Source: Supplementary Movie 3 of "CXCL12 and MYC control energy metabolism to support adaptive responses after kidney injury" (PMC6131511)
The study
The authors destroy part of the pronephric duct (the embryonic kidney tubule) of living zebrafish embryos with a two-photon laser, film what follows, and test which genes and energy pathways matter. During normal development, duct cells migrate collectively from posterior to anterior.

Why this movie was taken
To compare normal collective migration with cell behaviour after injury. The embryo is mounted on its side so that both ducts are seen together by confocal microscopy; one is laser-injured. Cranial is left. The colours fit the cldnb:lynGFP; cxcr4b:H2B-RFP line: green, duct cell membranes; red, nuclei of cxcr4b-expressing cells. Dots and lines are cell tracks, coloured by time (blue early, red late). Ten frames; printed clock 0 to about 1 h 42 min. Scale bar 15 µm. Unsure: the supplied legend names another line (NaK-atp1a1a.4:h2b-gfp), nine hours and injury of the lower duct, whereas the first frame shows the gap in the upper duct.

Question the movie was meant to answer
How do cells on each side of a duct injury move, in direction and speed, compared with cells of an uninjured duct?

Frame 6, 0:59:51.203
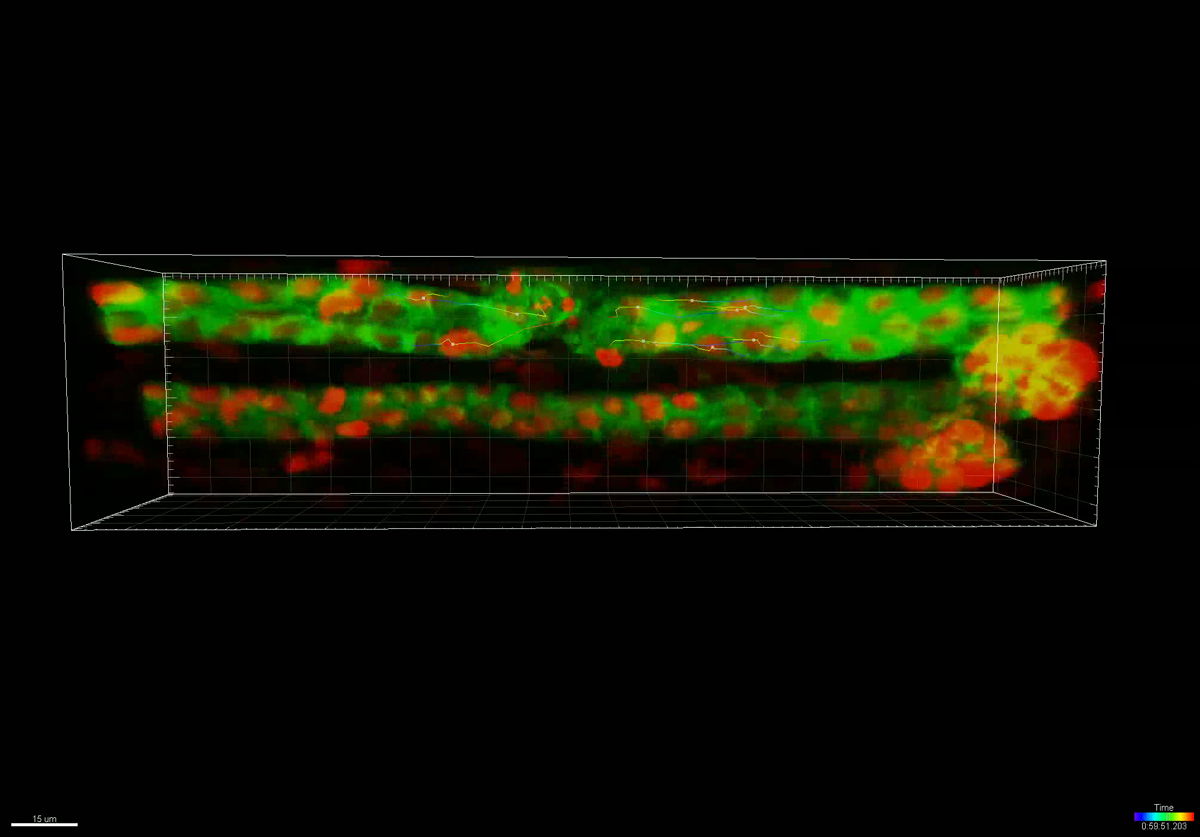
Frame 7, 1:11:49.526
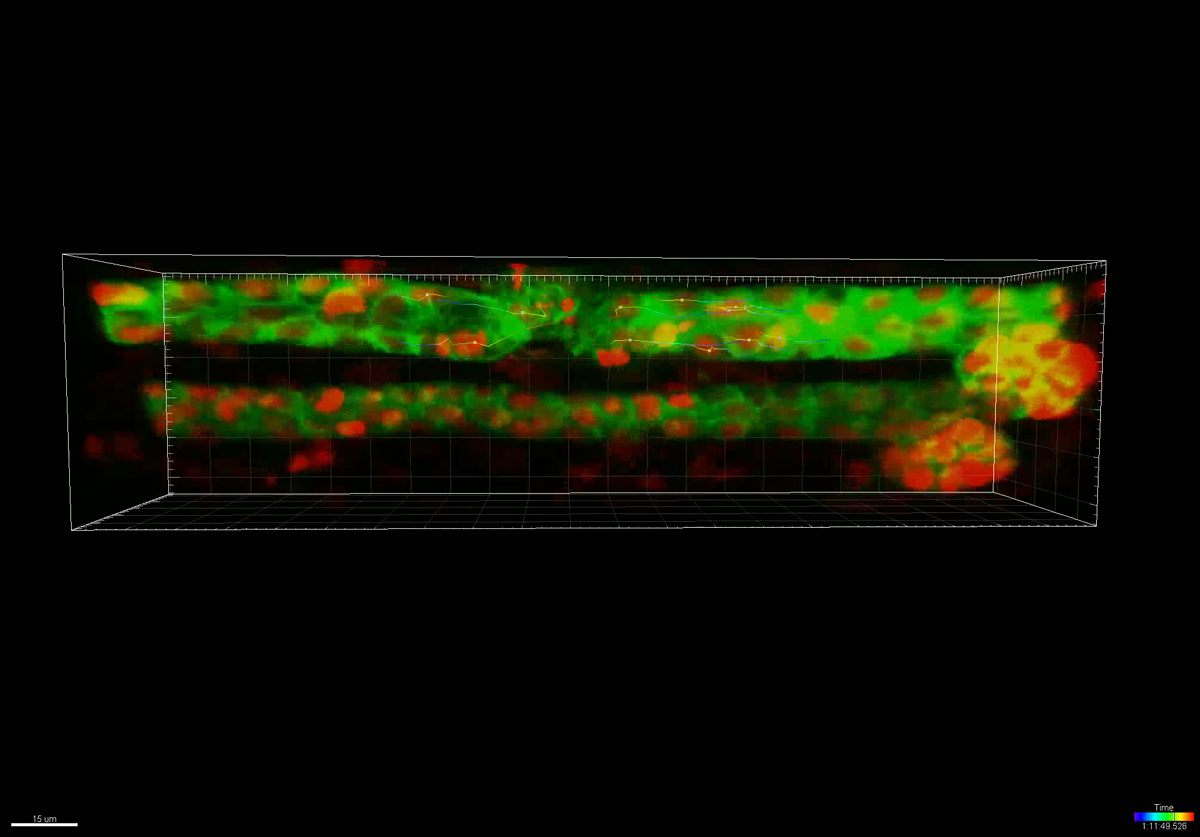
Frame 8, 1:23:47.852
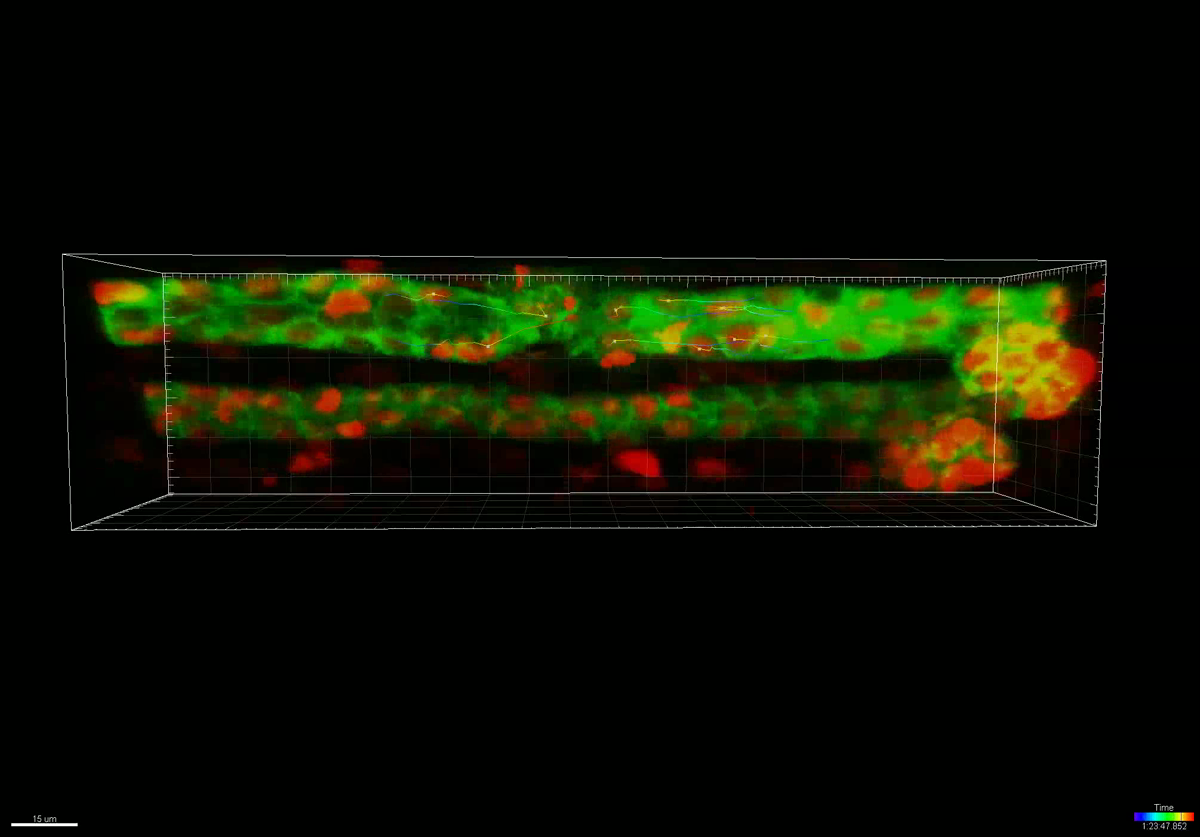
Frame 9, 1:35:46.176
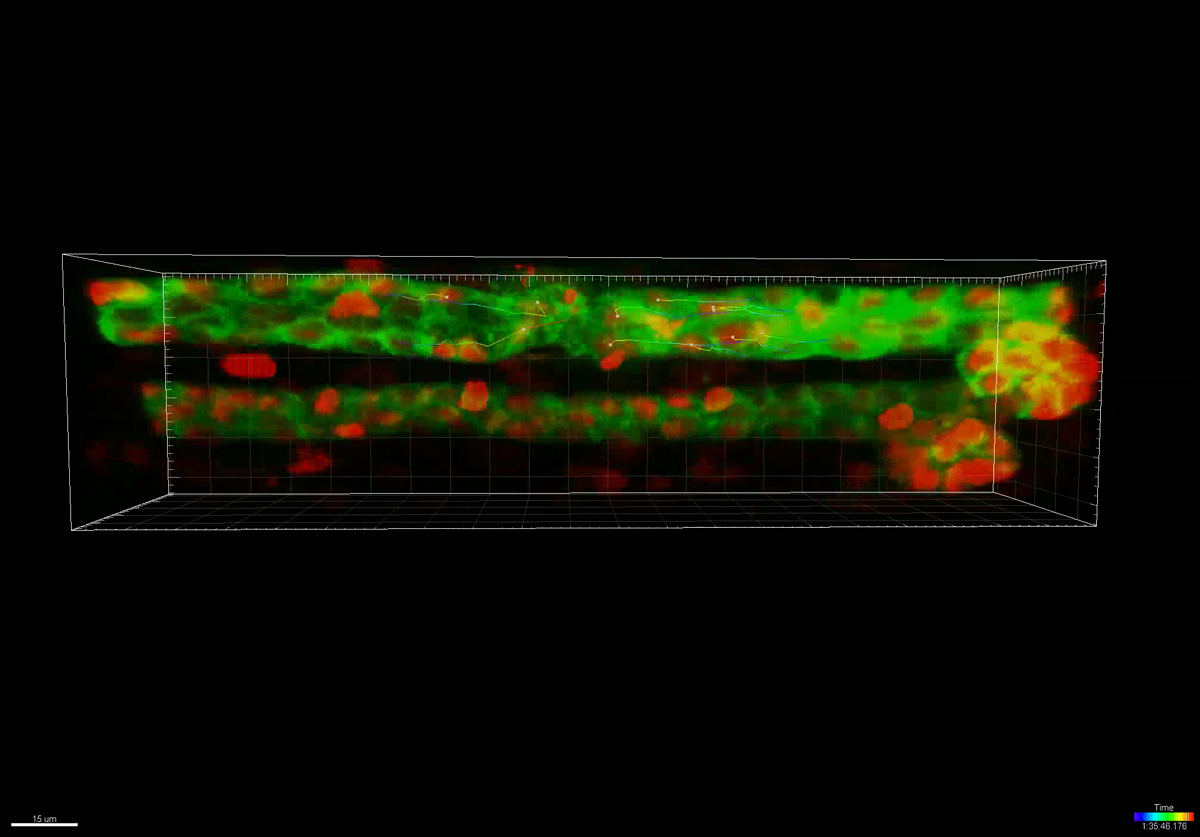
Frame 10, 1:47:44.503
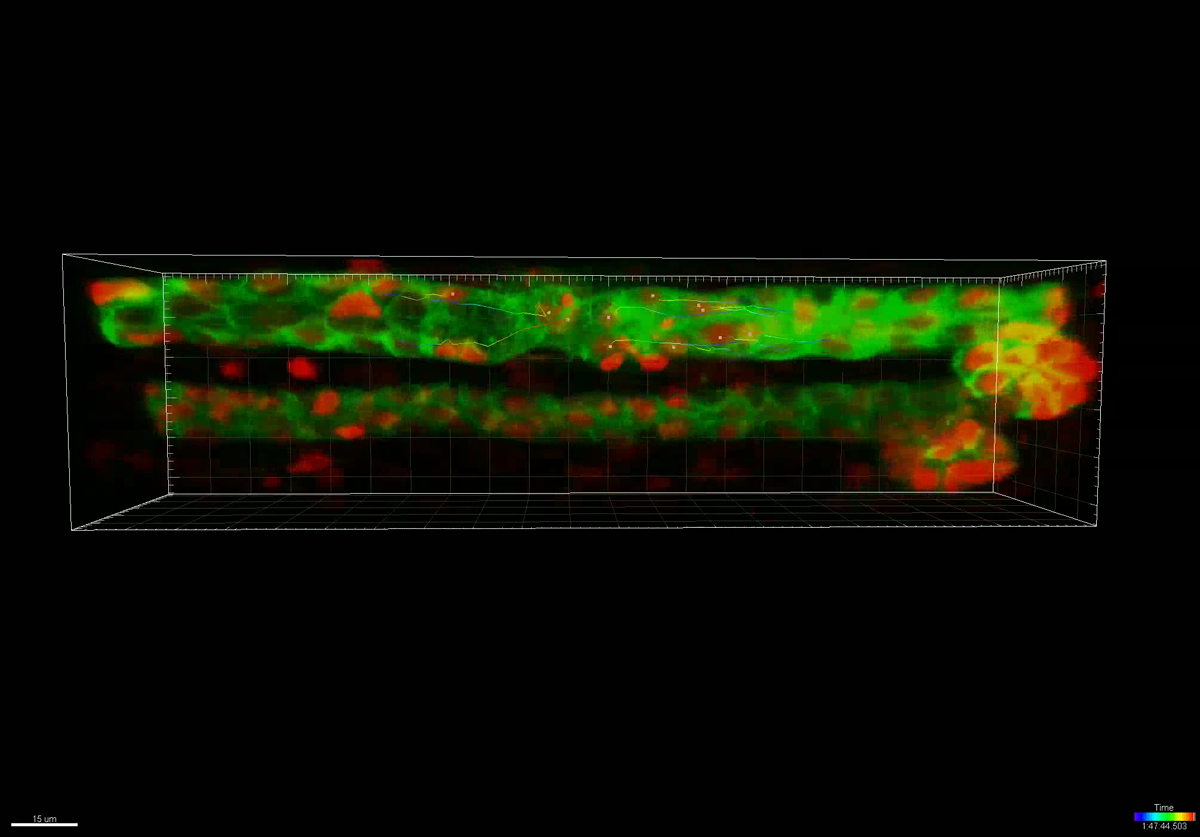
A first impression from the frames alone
The anterior stump swells and its centre dims late, while the posterior stump does not. Frames: the anterior stump widens from about 14.5 to 17 µm, its centre loses membrane signal while outlines at the walls persist, and dark rounded spaces become visible; the posterior stump shows no such change. Knowledge: filtrate arrives from the head, and obstructed tubules dilate. Inference: the anterior stump may have closed off or plugged, trapping fluid, so pressure could add tailward push during the late fast steps. Cell flattening, intracellular vacuoles or injury-related oedema could look similar. The swelling appears after the reversal, so it probably did not start it.

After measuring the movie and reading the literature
Cut kidney tube balloons on its upstream side
In three of three single-cut movies in which the tube's interior can be seen, the head-side stump of a laser-cut zebrafish kidney tube widens and opens a dark, probably fluid-filled space while the tail-side stump stays solid, as the paper's own account of dilation would predict; whether that fluid pushes cells was not tested and the little evidence here is against it.

No movie here contains a tracer, optical section or filtration block, and I did not track nuclei in the main movie. So the cause of the swelling, and any push it gives, is untested.

A cut kidney duct has an upstream half that still receives fluid from the head and a downstream half that does not. The first reader saw the upstream stump swell and darken late in Movie 3 and asked whether trapped fluid pushes cells tailward.

The change is there. From frame 6 to 10 the anterior core dims 31% while its edges hold. Dark, nucleus-free space in its outline rises from about 1% to 14%, and mean width from about 12 to 15 µm. The posterior stump and uninjured duct gain no such space. Some of the dimming is shared: the uninjured duct loses about 15% over the same frames, and the posterior stump is too bright on the display to be a good intensity control. The locally normalised dark area is the stronger measure. At least one rounded body was a cell outline earlier.

It is seen in 3 of 3 single-injury movies whose interior is visible, and in 0 of their 3 posterior stumps. In Movie 1 the anterior stump widens about 60% and its core falls to 0.28 of its walls. In Movie 6 an axial, thin-walled chamber inflates, partly deflates and inflates again. Movie 2 is less kind: its upstream stump, partly in view, shows no clear balloon, and its isolated patch bulges at the tail end without upstream fluid. Movie 8's rendering hides the interior. Widening alone is therefore not diagnostic; widening with a dark core is.

Fluid behind a blocked outlet remains the best explanation, by inference. The push does worse. In Movie 1 the one marked anterior-edge cell moves tailward before swelling and slows as the balloon peaks, although it also moves quickly as swelling begins. In Movie 6 the main advance precedes the greatest swelling but overlaps a smaller first one, and later drift limits the comparison.

The source paper already reports proximal dilation, ascribes it to ongoing filtration in a mutant, and finds repair largely independent of flow. Figs. 1c, 2a and 5a show the balloon. Fig. 3 and the supplementary figure images were not opened. Related papers read by keyword did not report this dilation; one was unavailable.

Verdict: real, repeatable in single cuts, and already in the source paper; the pressure-push idea is unsupported.

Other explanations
1. Vacuoles, oedema or cell swelling (0.08). For: separate rounded spaces in the main movie, one earlier outlined as a cell profile. Against: Movie 6's axial wall-bounded chamber; 0 of 3 posterior stumps darken.
2. Thinning as cells leave and flatten (0.08 alone; may contribute). For: cells migrate; the bulge in Movie 2's isolated patch shows shape change without filtrate. Against: thinning alone should not widen the tube.
3. Focus, bleaching or display (0.04). For: 15-18% shared dimming and an apparently clipped posterior stump. Against: edges at x 330-450 stay bright, dark area is locally normalised, and two other movies repeat it.
4. Pressure adds tailward push (0.08, an addition to the best explanation; not tested by intervention). Against, 2 movies: in Movie 1 the one marked anterior-edge cell moves from about x 360 to 400 in 9-33 min before swelling, then slows (about 460 at 70 min, 480 at 94 min) as the balloon peaks. In Movie 6 the tip advances about 90 px (18 µm) at 8-48 min and not during the largest swelling, but drift after 72 min weakens this. For: the Movie 1 cell is about as fast or faster at 33-52 min (about 400 to 440), when swelling starts; and Movie 6's early advance overlaps a first, smaller swelling (core/edge 0.41 at 32 min). The timing is therefore suggestive only. The paper reports repair downstream of occlusion and in ift88 mutants.

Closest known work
Nearest, opened: PMC6131511 (the source). Same one-sided dilation, same filtration explanation and flow-independence tests. Left as new: only a rough time course of swelling in three wild-type-type repair movies against cell motion, with no new mechanism.
PMC3399848 (opened by keyword): obstruction just distal to the proximal tubule blocks flow and migration 'without causing tubular dilatation'; no laser cut or reversal in the passages read.
PMC9322613 (opened by keyword): same injury and reversal; passages mention patency, not dilation.
PMC9455417 (opened by keyword): same injury model; no match for dilation, lumen, fluid, flow, pressure or obstruction.
PMC5069491 (opened by keyword): laser severing at an earlier stage; no dilation passage found.
PMC2613420: not available, not read.

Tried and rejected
First crops missed the duct. Width alone was rejected as proof: it changes with threshold, the posterior stump of Movie 6 widens too, and an isolated patch end in Movie 2 bulges. Late automated widths for the Movie 2 patch centre (85-92 px, core/edge 0.40-0.56 from frame 61) would look like a balloon, but contradict the visible thinning and are attributed to nearby tissue in the mask. Early Movie 1 and first-frame Movie 6 values are affected by brightness, view or debris and were not used as baselines. Movie 6 late tip retreat was not claimed because of drift. Its 48-64 min deflation (core/edge back to 0.63-0.70) could be leak and reseal or focus; one event, not claimed.

